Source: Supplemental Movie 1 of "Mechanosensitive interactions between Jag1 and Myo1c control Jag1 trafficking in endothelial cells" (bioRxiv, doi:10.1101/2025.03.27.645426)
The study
The authors expose cultured human umbilical vein endothelial cells (HUVECs) to fluid shear stress, look at where the membrane protein Jag1 is in the cell, and search for proteins near Jag1 with and without shear.

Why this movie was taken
It is one of three live recordings under shear (Movies 1-3), to be compared with two static recordings (Movies 4 and 5). HUVECs were transduced with lentiviral Jag1-eGFP; the single grey channel shows eGFP, so brighter means more tagged Jag1. Cells were in a collagen IV-coated parallel-plate flow channel, imaged by widefield fluorescence with a 40x air objective, one image every 4 min with 2 s exposure. Shear was raised in 4 steps over 4 h to 1.8 Pa. The printed clock runs from 00:00 to 06:00, which with 91 frames fits hours:minutes. Scale bar 20 µm. The flow direction is not marked in the two frames seen, and it is not stated whether clock zero is the start of flow. Hot pixels were removed by filtering.

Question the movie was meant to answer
Does the distribution of Jag1 in the cells, or the cells' position or shape, change during exposure to shear, and if so when and where?

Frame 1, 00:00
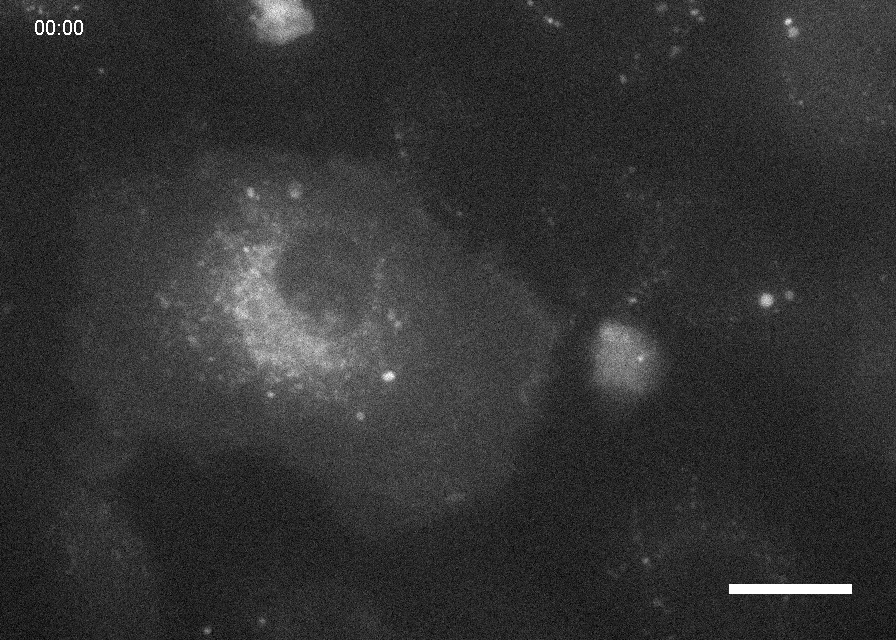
Jag1 is a single-pass membrane ligand that endothelial cells make in the ER, pass through the Golgi and deliver to the surface, where it binds Notch on a neighbour. From other work, endocytosis by the ligand-bearing cell supplies the pull that activates Notch, so where Jag1 sits helps determine which contacts can signal. Endothelial cells also sense shear: over hours to days they can align, polarise organelles along the flow, and in HUVECs kept at about 1 Pa for 24 h Jag1 polarises in the flow direction (PMC13440619). The experiment asks whether Jag1 is relocated as shear rises to 1.8 Pa, and whether the cell moves or reshapes with it. The supplement gives "top to bottom" for the shear movies, which I take as the flow direction.

At clock zero the central HUVEC is broad and polygonal, about 75 µm across, with no obvious elongation. Most of its concentrated Jag1-eGFP lies in a granular crescent hugging the dark nucleus on its downstream and lateral sides, probably ER and Golgi cargo plus clustered vesicles, although the cell's thickness there adds to the widefield signal. A few bright puncta nearby are probably endosomes or lysosomes. The thin periphery carries a dim, fairly even haze, consistent with surface Jag1, and the upstream and downstream margins are about equally bright. Neighbours express much less, so contacts are hard to trace; the compact bright bodies are probably rounded or dying cells. Whether flow has already begun is unknown.

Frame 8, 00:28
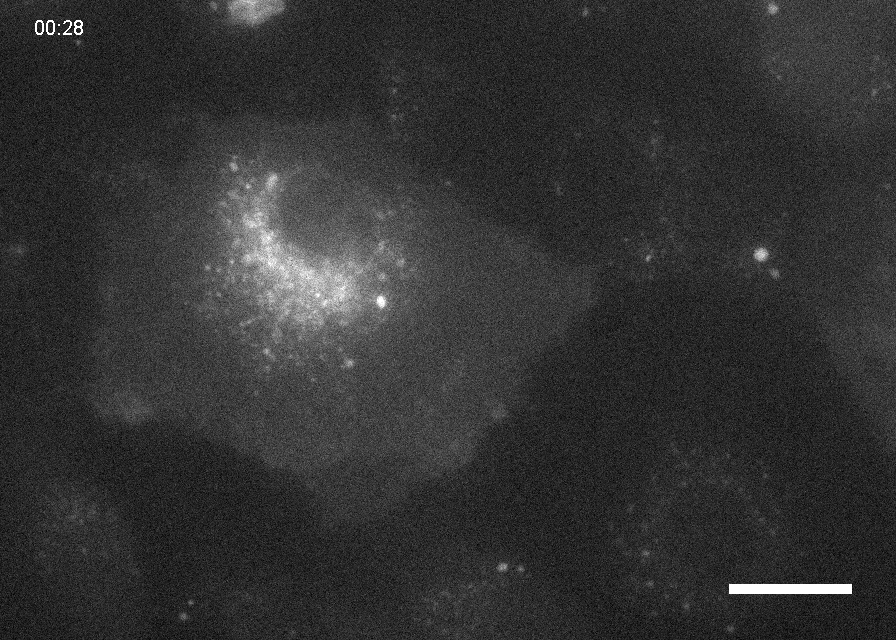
The central HUVEC shifts its nucleus and Jag1-rich compartment together against the presumed flow, while remodelling its margin. The nucleus moves about 9 µm upstream, mostly after 00:08, and closes in on the upstream margin by about 4 µm. The Jag1 crescent moves with it and swings further toward the nucleus's downstream side, with fewer puncta scattered outward. Neighbouring structures move the same way by 0–7 µm, so field drift or a shared response contributes, but the uneven amounts argue against drift alone. A shared cytoskeletal pull on nucleus, ER-Golgi and vesicles could explain the coupling without new Jag1 sorting. The cell also extends one pointed corner by about 6 µm and pulls in adjacent margins, so it reshapes without clearly elongating.

The rounded body beside the cell creeps about 14 µm the opposite way by 00:20, then is gone by 00:24, supporting a loosely attached, dying cell carried off by flow that is already running. Jag1 thus lies downstream of the nucleus. Peripheral Jag1 stays diffuse, with upstream and downstream margins still about equally bright.

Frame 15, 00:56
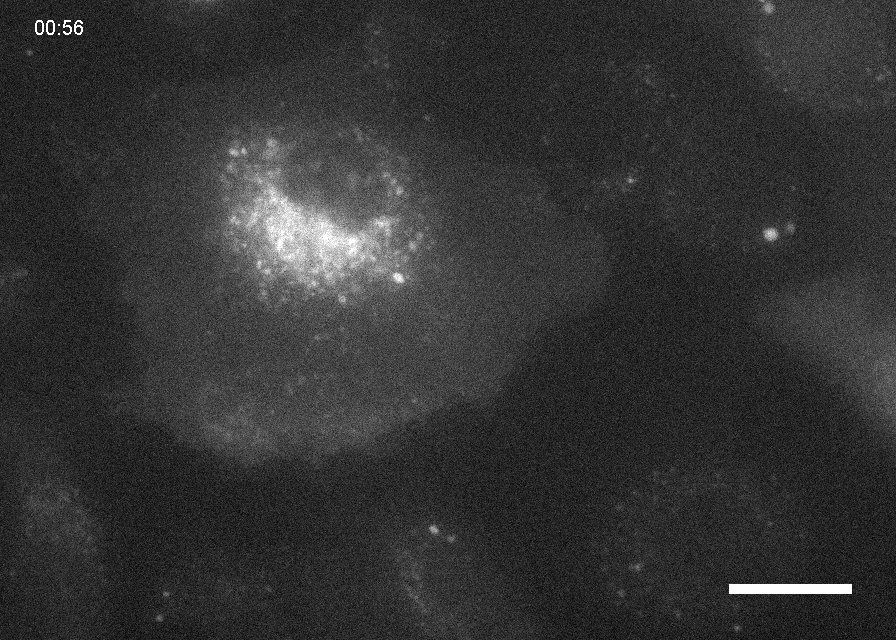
The central HUVEC keeps moving upstream while its Jag1 becomes polarised downstream, in the perinuclear pool and now at the margin. The nucleus shifts about 6 µm upstream, and the pointed downstream margin withdraws by about 9 µm and rounds off, probably through actomyosin contraction. Most neighbouring structures also move upstream, by 0–9 µm, so drift or a shared response contributes, although one neighbour spreads sideways into the adjacent gap.

The Jag1-eGFP crescent completes its swing to the nucleus's downstream side by about 00:40 and becomes more compact as outlying vesicles draw inward, consistent with dynein transport toward the microtubule-organising centre, though a slight focus change sharpens the puncta. From 00:40 the downstream margin is roughly 1.3–1.8 times as bright as the upstream one, after being equal at 00:28: a faint Jag1 band gathers there while the upstream haze dims. This may be real surface enrichment or just folded, thicker membrane; eGFP alone cannot tell them apart.

Another rounded body slides out of the field, moving mainly crosswise, so it says little about flow.

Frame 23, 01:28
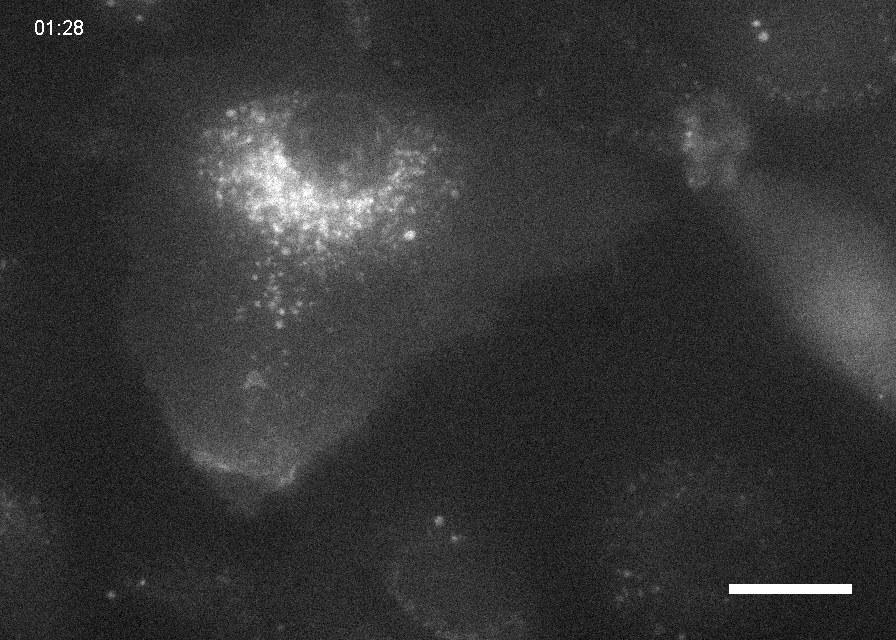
The central HUVEC stops moving upstream at about 01:08 and draws Jag1-carrying membrane inward from its downstream margin. Small puncta gather near that margin by about 01:08, then approach the perinuclear crescent as a group, covering roughly 15 µm by 01:28. At under 1 µm/min net, this is far slower than continuous dynein runs, so actin-driven retrograde flow or intermittent motor transport is likely. A larger irregular Jag1 structure appears behind them at 01:24 and is smaller and farther inward by 01:28. It could be a collapsing ruffle or a macropinosome; endocytosis is plausible but unproven.

This margin narrows and sends out a thin flap beyond a sharp Jag1 line, so it is protruding, not simply retracting. It stays about 1.6–1.8 times as bright as the upstream margin; the line fits a membrane fold, though true enrichment remains possible.

The cell becomes triangular as a side corner extends at least 10 µm. Beside that corner a dim neighbour appears to die: from 01:16 its bright vesicles and faint granular body draw together, and by 01:24–01:28 they form a rounded, blebbed ball next to the tapered neighbour's tip, as in apoptosis. The main Jag1 pool stays beside the nucleus.

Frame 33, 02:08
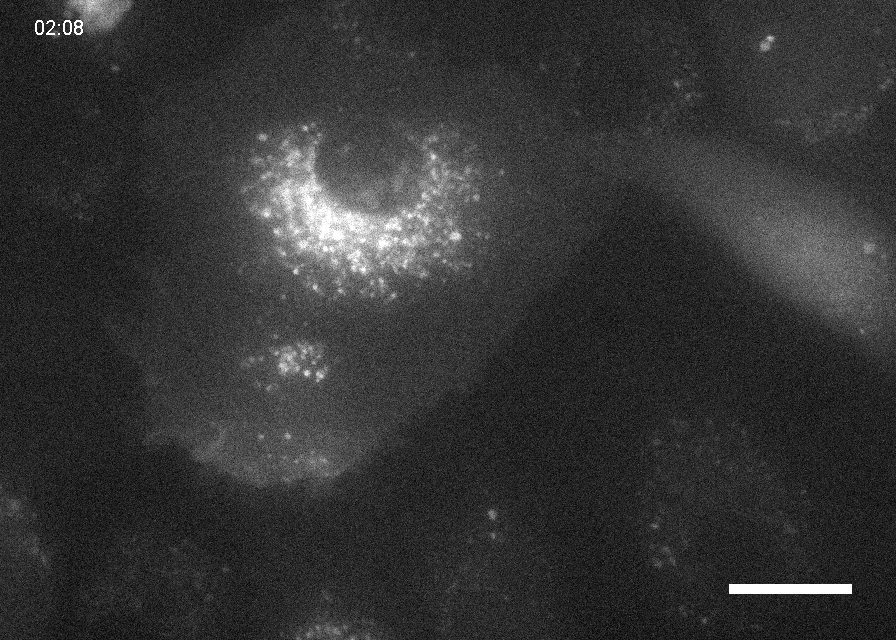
The central HUVEC is turning its downstream margin into a broad, ruffling lamella and reversing its direction of travel. The narrow tip ruffles, a side flap spreads from about 01:56, and by 02:08 the edge is a wide fan. From about 01:48 the nucleus and crescent begin to move the other way, about 5 µm toward the gap and slightly downstream. With the Jag1 crescent between the nucleus and this edge, the layout now resembles front polarity, with the front pointing along the flow.

The leading Jag1 puncta merge with the crescent. Later ones stop short and gather by 01:56 into a tight cluster, still separate from the main pool at 02:08. These are probably endosomes or macropinosomes held where retrograde flow slows, though a local microtubule hub is possible.

The blebbed body detaches: it is displaced about 18 µm downstream between 01:32 and 01:40, across the tapered neighbour, and is gone by 01:44, as expected if flow sweeps a dead cell away. The neighbour's own tapered end then reaches the central cell's corner, without visible Jag1 enrichment there.

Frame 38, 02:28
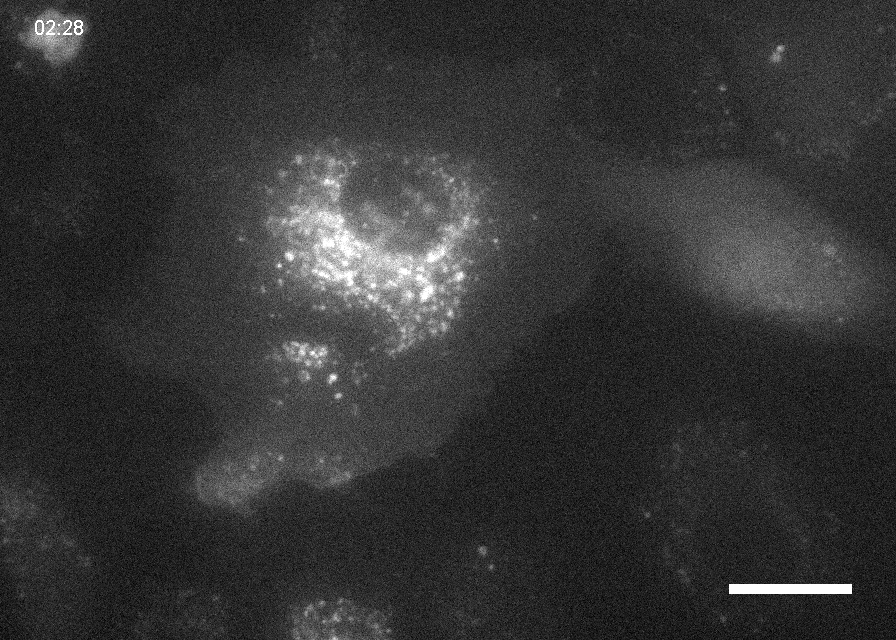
The central HUVEC is advancing its nucleus and main Jag1 pool toward the ruffling side, along the presumed flow. The nucleus shifts about 7 µm downstream and slightly sideways, mostly after 02:16; actomyosin or microtubule forces on the nucleus are likely. Several neighbouring structures now also move downstream, by about 2–6 µm, while the tapered neighbour moves mainly sideways, so drift alone cannot explain it.

The fan's outer corner draws in and the edge narrows to a blunt, Jag1-bright lobe, lifting the downstream margin to nearly twice the upstream brightness; a thick ruffle is likelier than specific enrichment, though neither is excluded. The flank facing the open gap becomes scalloped, then spreads by several micrometres.

From 02:24 the crescent sends a lobe of vesicles toward this margin, curving around a Jag1-poor bay. This could be an organelle-excluding actin zone or a large vacuole. The separate vesicle cluster barely moves while the crescent approaches, and a few puncta trail behind it from the margin.

The tapered neighbour shortens, broadens and shifts closer, still without visible Jag1 enrichment at their interface.

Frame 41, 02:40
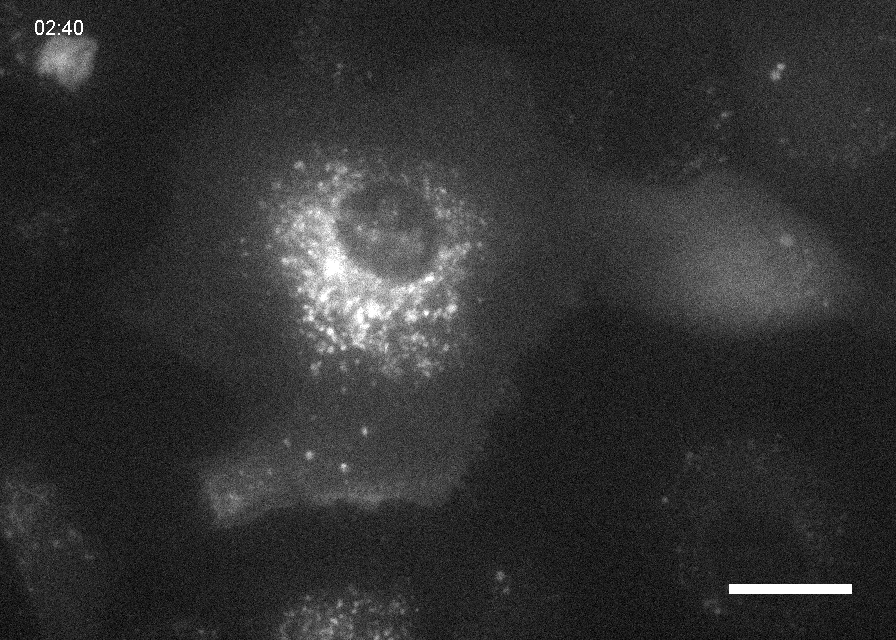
The central HUVEC gathers its outlying Jag1 vesicles back into the perinuclear pool. The crescent spreads into the Jag1-poor bay from 02:32, while the separate cluster loosens and shifts about 4 µm toward it; by 02:36 the two are continuous. Such quick filling argues against a stable vacuole and better fits a transient organelle-excluding zone, perhaps actin-rich, with microtubule motors then mixing the vesicles. A compact Jag1-rich patch stands out beside the nucleus from 02:36, possibly Golgi near the microtubule-organising centre.

New puncta appear behind the outer margin by 02:40, suggesting continued inward traffic, probably endocytic. The margin's gap-side end spreads about 8 µm, squaring the lamella. Its thin Jag1 line still looks like a ruffle, but the downstream margin as a whole is now about 2.3 times as bright as the upstream one.

The nucleus shifts another 5 µm toward this side. Several surrounding structures move 3–4 µm similarly, yet the nucleus also gains about 4 µm on its own upstream margin, so much of the shift is movement within the cell. The tapered neighbour keeps shortening, without visible Jag1 enrichment at the interface.

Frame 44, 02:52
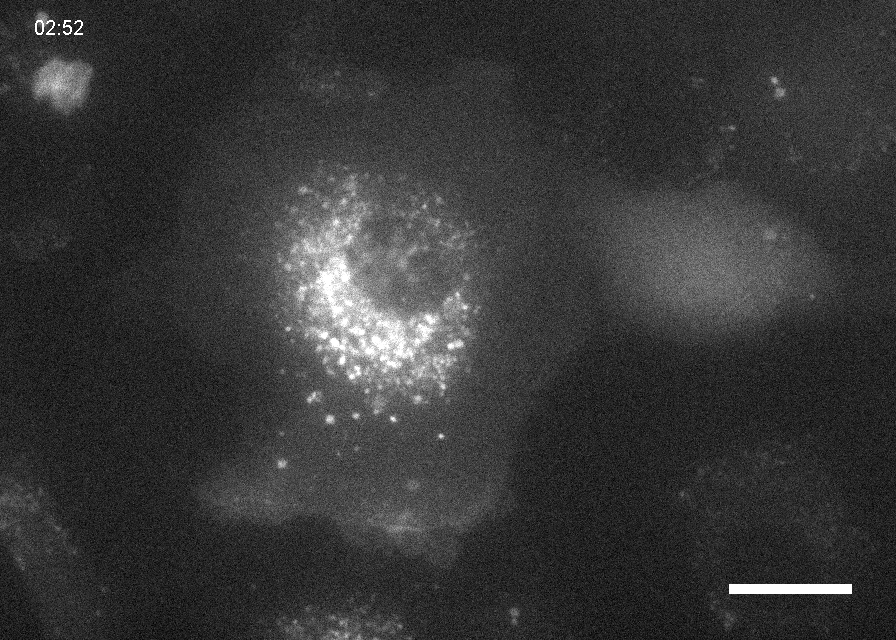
The central HUVEC is pushing out a new sheet from its ruffling margin while Jag1 vesicles continue inward from behind it. The Jag1-bright edge thickens by 02:44, and by 02:52 a thin flap reaches about 6 µm beyond it. That leaves the bright line inside the cell, which supports a fold or ruffle rather than a stable Jag1-enriched edge. Renewed actin polymerisation is the likely driver.

Puncta behind the margin move inward at roughly 0.5 µm/min, while the perinuclear pool advances and nearly meets them. A new pair emerges from the outer corner at 02:48, as that corner's bright lobe flattens and dims. A larger, faint round body behind the ruffle from 02:48 could be a macropinosome. All this fits continuing membrane uptake, though Jag1-specific endocytosis is unproven.

The nucleus shifts about 6 µm toward this side. Other structures move unevenly by 3–6 µm, but the nucleus also draws 5–7 µm away from its own upstream margin, so it is being moved forward inside the cell before the rear follows. The compact patch beside it persists, as expected for Golgi, and the pool begins to lean toward the flank away from the gap.

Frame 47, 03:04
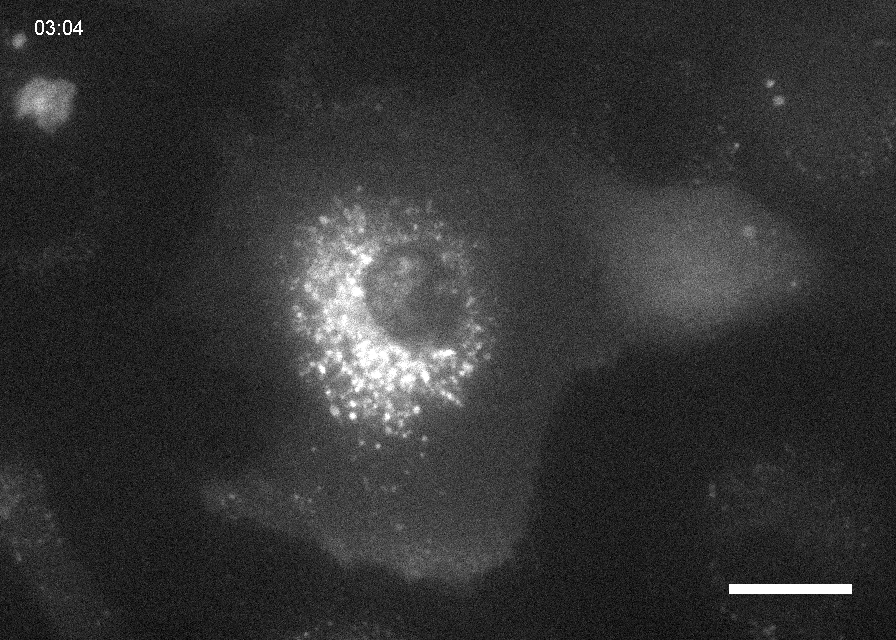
The central HUVEC is now converting its ruffle into a flatter, advancing lamella while its Jag1 pool swings off the lamella side. By 02:56 the Jag1 line has softened, and by 03:04 the front is a smooth convex lobe with a broad haze. The sharp line was therefore probably a fold, but the downstream margin remains about twice as bright as the upstream one, so the broader Jag1 asymmetry outlasts it. The flank facing the tapered neighbour also spreads a small shelf by 03:04, while the opposite flank draws in by up to 5 µm, so actin-driven protrusion is probably paired with actomyosin retraction.

The nucleus and Jag1 crescent advance about 5 µm together. Surrounding structures move 1–4 µm in differing directions, so much of this is probably true translocation, and the upstream margin now starts to follow. The outlying puncta join the pool by 03:00, partly because it advances onto them; only smaller, dimmer ones remain in the lamella, perhaps because uptake slows as ruffling subsides. A short row of Jag1 vesicles on the pool's gap side at 03:04 suggests a microtubule track. The main pool is now shared about equally between the lamella side and the flank away from the gap.

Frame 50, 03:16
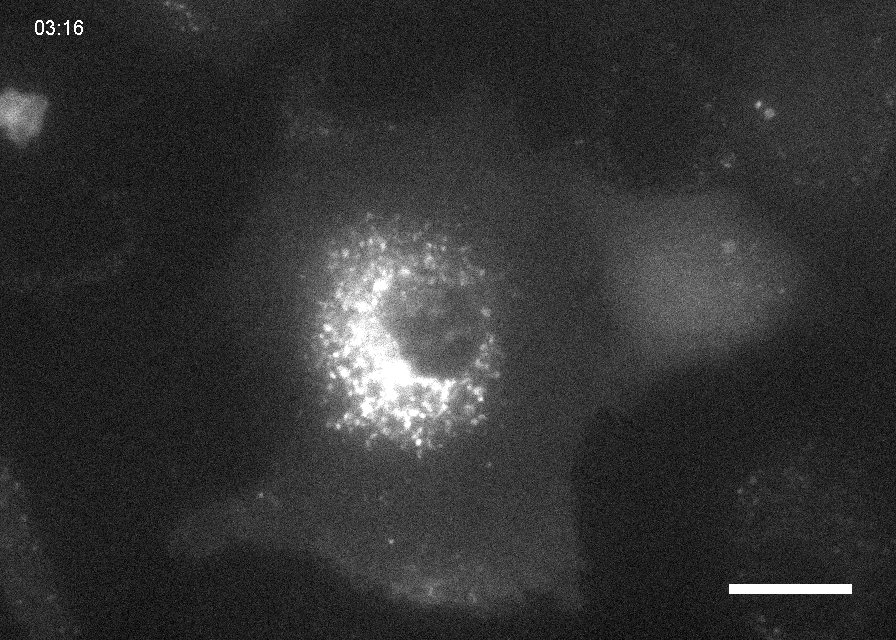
The central HUVEC is broadening its lamella and bringing the nucleus after it, now leaning toward the open gap. The gap-side corner advances steadily by about 12 µm and that flank by about 5 µm, while the opposite end extends a thin flap 6–8 µm, mostly by 03:12. Actin polymerisation along a wide front probably drives this. The far flank of the cell body draws in, consistent with contraction there. Jag1 patches brighten behind the front at 03:12–03:16, like renewed ruffles, and the downstream margin stays about twice as bright as the upstream one.

The nucleus moves about 5–6 µm; nearby structures shift 3–5 µm in different directions, so drift explains only part. The main Jag1 pool travels with it but keeps swinging: by 03:16 the flank away from the gap carries more Jag1 than the lamella side, with the densest part at the shoulder between them. The nucleus pushing toward the gap faster than the pool could explain this. Few puncta remain ahead of the pool, supporting reduced uptake or completed inward transport. The vesicle row is gone by 03:08, so its microtubule-track reading stays weak. The tapered neighbour's puncta shift about 4 µm closer, again without visible Jag1 enrichment at the interface.

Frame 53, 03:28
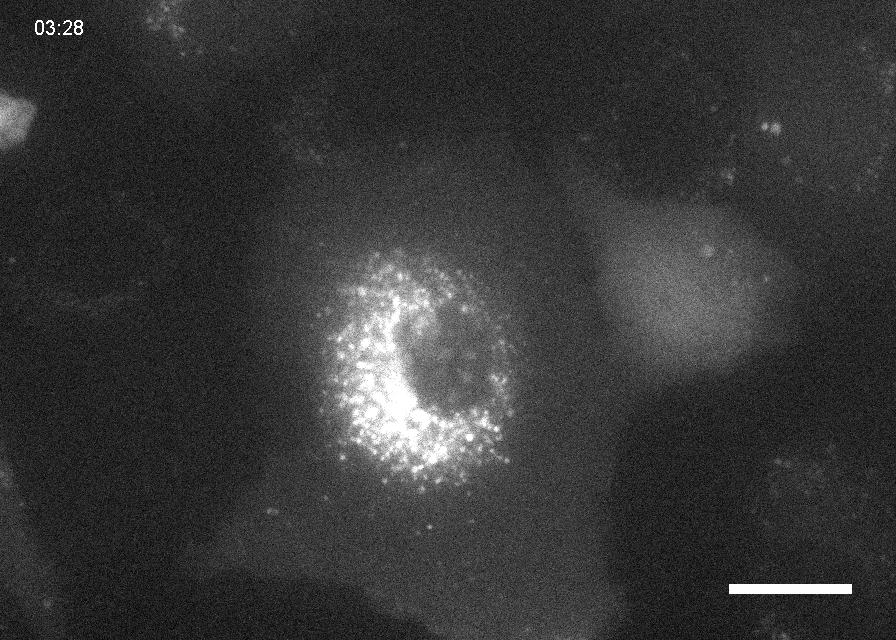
The central HUVEC protrudes first and then brings its nucleus and Jag1 pool forward, as expected for mesenchymal-type crawling. Around 03:20–03:24 the advancing front runs into the field's edge, so its true extent is now hidden. The nucleus advances about 6 µm, fastest after 03:20 at roughly 2–2.5 µm per 4 min, about twice what nearby structures move, suggesting cytoskeletal forces rather than drift alone. The gap-side flank spreads about 5 µm, while the opposite flap thins and the bay beside it fills in, consistent with actin-driven spreading along a broad front.

The Jag1 patches behind the front fade by 03:20, supporting transient ruffles, although a small bright spot shows at the gap-side corner at 03:24 before the edge is lost. One Jag1 punctum moves inward about 4 µm by 03:20, then stalls as the pool approaches; otherwise, inward traffic stays sparse. The pool remains heaviest on the flank away from the gap, its densest part stretched along the now more oval nucleus and reaching round to the lamella side. The tapered neighbour still shows no Jag1 enrichment at their interface.

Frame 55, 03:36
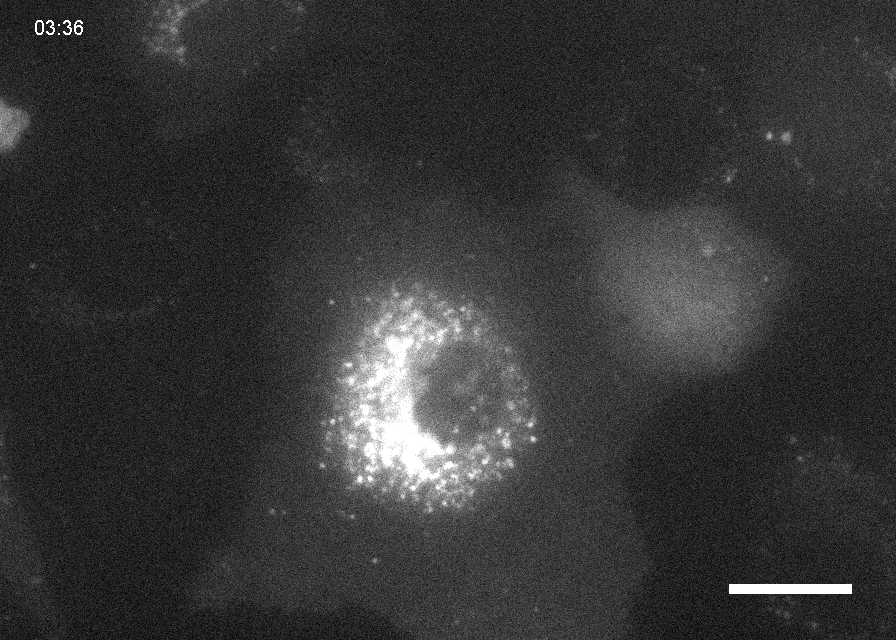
The central HUVEC keeps crawling downstream, with the nucleus and Jag1 pool travelling together and the rear now following. The nucleus advances about 5 µm, more in the second step than the first, while the tapered neighbour's vesicle stays almost fixed. Stage drift therefore explains little, and active cytoskeletal transport of the cell body is likely. The upstream margin draws in about 6 µm, keeping pace, as expected from rear contraction and adhesion release. Cells behind shift 2–5 µm the same way, which fits a shared cue such as flow, or movement into open space.

The lamella's gap-side flank spreads roughly 4–5 µm and the bay in its front fills by a similar amount, consistent with continued actin-driven protrusion.

The Jag1 pool broadens into a fuller ring around a rounder nucleus. It remains heaviest on the flank away from the gap, with its densest part at the shoulder toward the lamella and the share on the lamella side falling. A lone punctum ventures beyond the pool at 03:32 but is no longer isolated by 03:36. Peripheral Jag1 looks diffuse in what remains visible, without enrichment at the neighbour interface; most of the leading edge is out of view.

